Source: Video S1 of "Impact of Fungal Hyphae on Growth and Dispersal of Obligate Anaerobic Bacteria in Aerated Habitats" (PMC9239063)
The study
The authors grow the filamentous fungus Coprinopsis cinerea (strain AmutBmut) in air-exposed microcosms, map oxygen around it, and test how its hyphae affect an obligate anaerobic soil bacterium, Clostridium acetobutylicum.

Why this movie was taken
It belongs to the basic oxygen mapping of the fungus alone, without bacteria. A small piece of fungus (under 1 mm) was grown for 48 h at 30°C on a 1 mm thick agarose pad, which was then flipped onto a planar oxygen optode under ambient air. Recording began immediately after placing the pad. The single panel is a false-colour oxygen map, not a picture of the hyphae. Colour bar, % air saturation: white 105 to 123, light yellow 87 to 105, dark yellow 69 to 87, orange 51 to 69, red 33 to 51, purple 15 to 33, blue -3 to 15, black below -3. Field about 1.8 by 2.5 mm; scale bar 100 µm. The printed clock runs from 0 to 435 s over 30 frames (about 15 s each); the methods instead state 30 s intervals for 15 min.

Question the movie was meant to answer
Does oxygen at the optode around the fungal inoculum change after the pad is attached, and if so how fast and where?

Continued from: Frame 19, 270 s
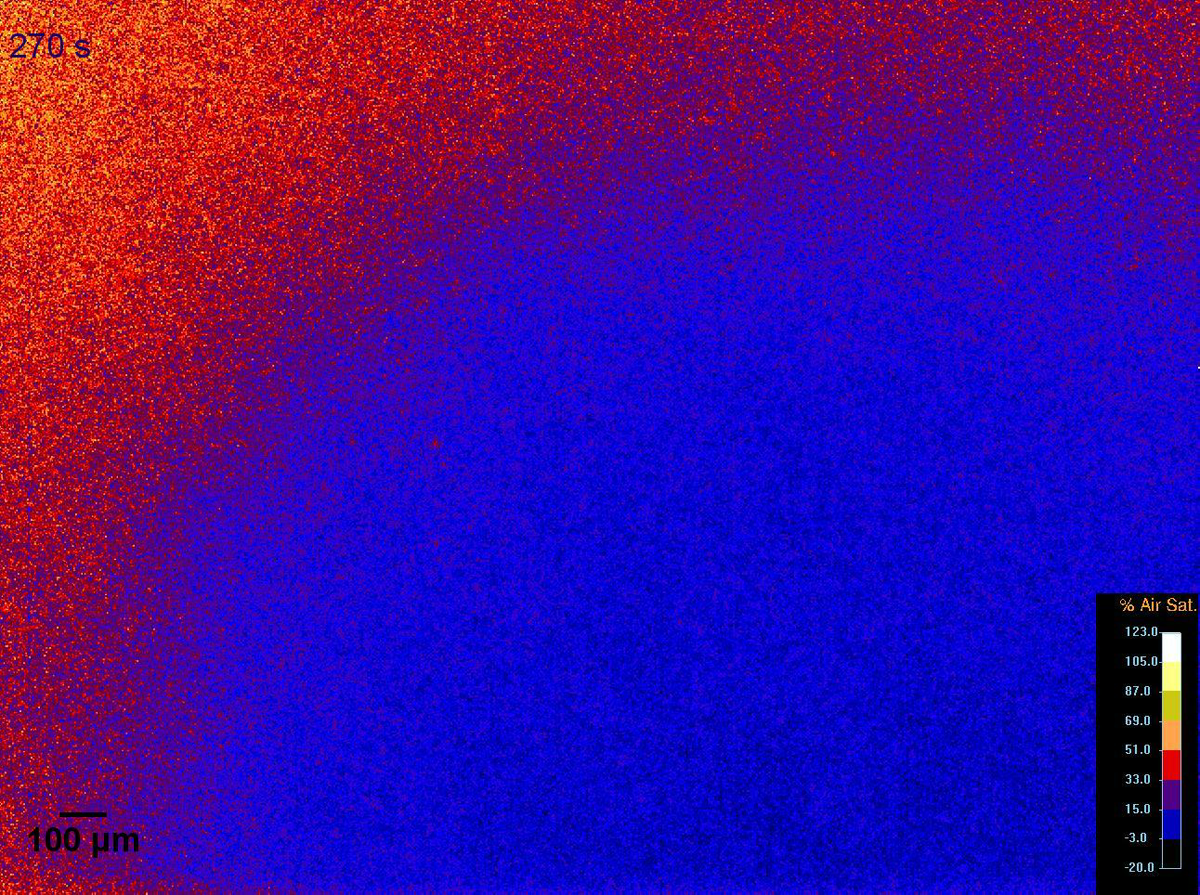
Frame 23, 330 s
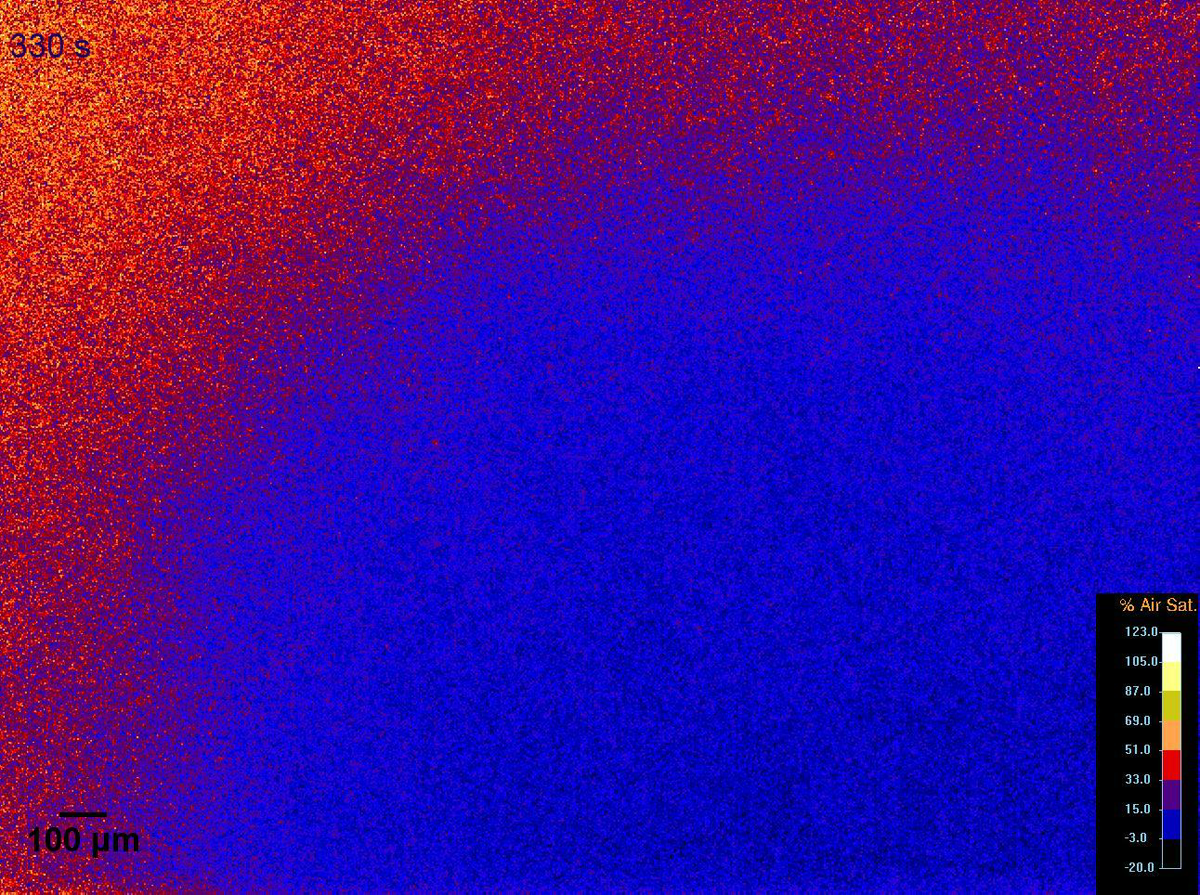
The mycelium has probably come close to a steady state, with its oxygen uptake nearly matched by diffusive supply. Over 60 s the near-anoxic border moves by less than about 20 µm on the late-draining flank, close to its frame-to-frame scatter. Only the flank facing the better-oxygenated side still creeps outward, by about 10 to 30 µm, as its margin loses around one percentage point. The far corner stays near 40 to 60% air saturation.

A stationary border does not mean respiration has stopped. If it had, diffusion should refill much of the core within a minute or two, yet the core stays within the -3 to 15% class. Hyphae there are therefore probably still consuming oxygen as it arrives. The far corner also remains well below air saturation, which fits lateral drain toward the core, sparse local hyphae, or both; calibration offset could contribute.

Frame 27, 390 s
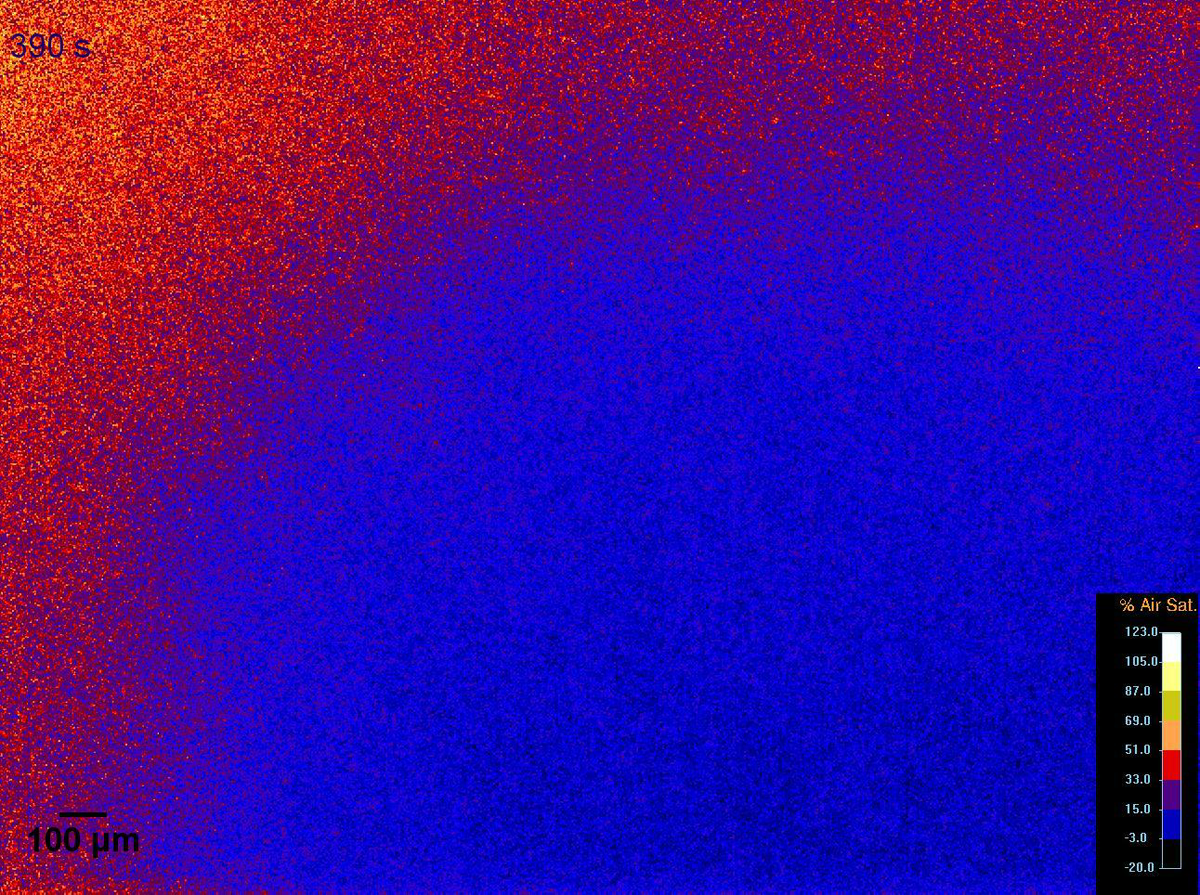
The mycelium probably stays near steady state overall, with hyphae consuming oxygen about as fast as diffusion delivers it, but one margin begins to regain oxygen. Over 60 s the near-anoxic border retreats by about 30 to 65 µm on the flank that drained late, mostly in the last 15 to 30 s, as oxygen there rises by only one or two percentage points. Elsewhere the border shifts by less than about 20 µm, the core stays within the -3 to 15% air saturation class, and the far corner remains near 40 to 60%.

The local regain could mean that resupply is catching up near one edge, that hyphae on this flank are respiring less, or that the pad's contact with the sensor has shifted slightly. Resupply through the whole gel surface should act more evenly, so it is unlikely to be the only cause. The persistence of a steep gradient elsewhere is informative: oxygen should be flowing down it into the core continuously, so some respiration must probably persist to remove it. The low zone's size therefore likely reflects gel thickness and access to air as well as hyphal demand.

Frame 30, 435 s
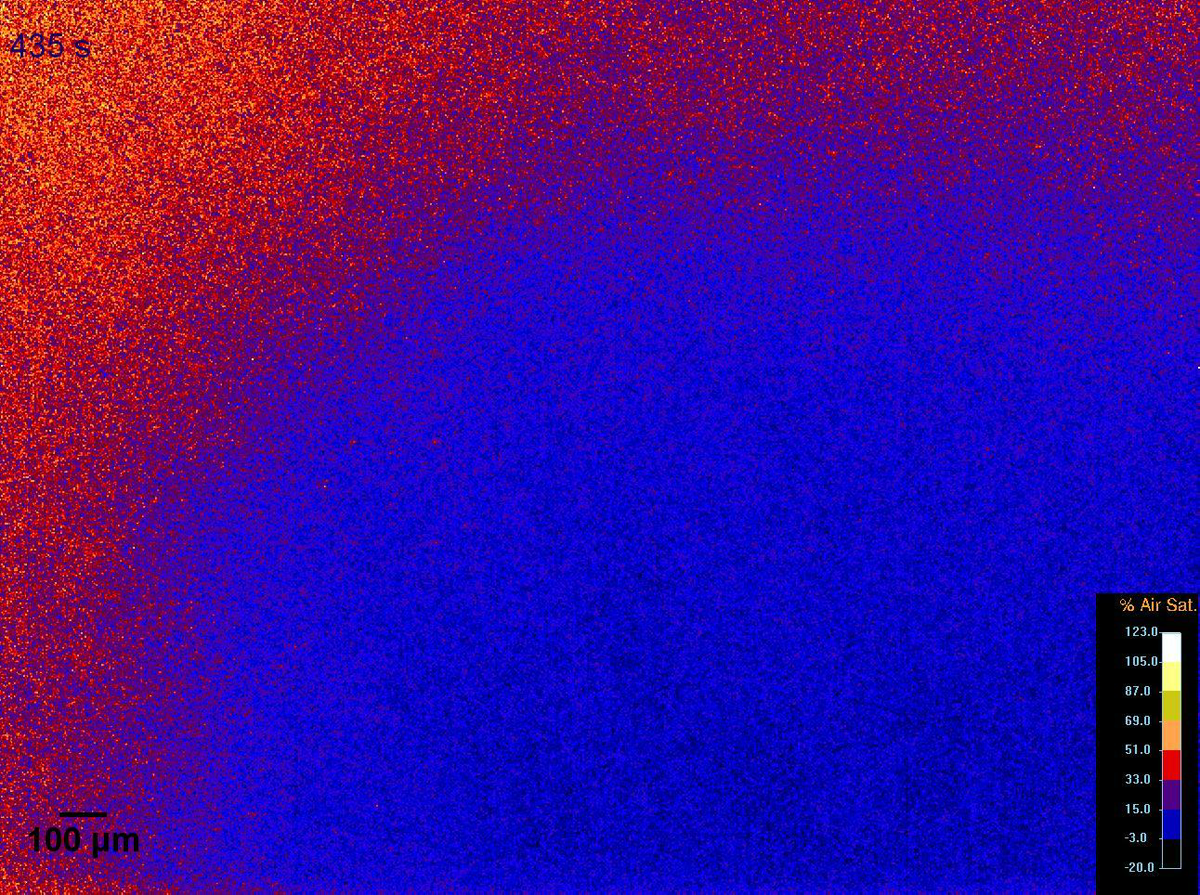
The mycelium has probably stayed in near-balance, using oxygen about as fast as it arrives. Over 45 s the core stays within the -3 to 15% air saturation class, and the far corner stays near 40 to 60%. The late-draining flank keeps the oxygen it regained but adds less than about one percentage point, and no border moves more than about 20 µm. The regain has therefore slowed and has not spread into the core. Resupply near one edge or slightly weaker uptake on that flank would both fit, and the change is too small to choose between them.

The movie's answer is that oxygen falls within the first minute, the core is near-anoxic by about 135 s, and the low zone has largely stopped spreading by about 270 s. Sustained hyphal respiration in a gel that slows resupply explains this best, though a fungus-free pad is needed to exclude attachment effects. In the open-air colony, shorter diffusion paths would probably make depletion milder, so this map shows strong oxygen demand rather than the oxygen level before flipping.

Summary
Respiring hyphae of *C. cinerea* consume oxygen that must reach them by diffusion. Flipping the pad probably slowed resupply by trapping the mycelium between the optode and 1 mm of agarose. At 0 s most of the field reads 69 to 105% air saturation, with a slight slope that the later loss does not follow and that may be largely optical. The most depleted region then loses about 8 to 11 percentage points per 15 s, reaching roughly 54% at 45 s and 20% at 105 s. By 135 s the core is near-anoxic, with almost all readings in the -3 to 15% class.

After that, the core has little left to lose, and the low zone spreads outward, most strongly along one flank up to 210 s. It has almost stopped by 270 s. From about 375 s that same flank regains one or two percentage points, while at 435 s the core is still depleted and the far corner stays near 40 to 60%. Because diffusion should refill the core within minutes, hyphae probably keep consuming oxygen about as fast as it arrives.

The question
Yes, oxygen at the optode falls quickly and unevenly after attachment. The fall is plain by 45 s, a broad rounded depleted zone is clear at 105 s, the core is near-anoxic by 135 s, and spreading has largely stopped by 270 s (compare 0, 105, 150, 270 and 435 s). The zone exceeds 1.5 mm and runs out of the field, while the far corner remains oxygenated.

The movie answers "how fast and where on the sensor" clearly, by its printed clock; the methods' 30 s intervals would double these times. It answers only partly where this lies relative to the inoculum, which is not visible, and why, because a fungus-free pad is not shown. Respiration is the best explanation.

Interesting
1. Oxygen falls almost steadily until little remains, with only modest slowing. This fits oxidases with high oxygen affinity, yet a thin hyphal sheet drawing on deep gel should show a strongly slowing fall. Hyphae growing into the gel, or a sensor or thermal lag, could straighten the curve. Confidence is low to moderate, because the display gives coarse oxygen classes. Faster imaging, depth profiles with microsensors and a respiratory inhibitor would test this.

2. One flank drains late, its near-anoxic border advancing about 115 to 270 µm between 150 and 210 s against 30 to 85 µm elsewhere, and the same flank gives back about 30 to 65 µm from about 375 s. Hyphal density or activity may differ around the colony, or this side may lie nearer an air-exposed edge or have less stable contact with the sensor. The asymmetry is clear; the regain is small and its cause uncertain. Image hyphae on the same field and rotate the pad.

3. Core hyphae stay near-anoxic for about 5 min, apparently while still consuming oxygen. They may be limited by supply and could shift toward fermentation, as another basidiomycete does over much longer oxygen depletion (PMC7038570), or draw on better-oxygenated hyphae. Supply limitation is probable; metabolic change is speculative. Vary pad thickness or ambient oxygen, and measure ethanol and a redox reporter.

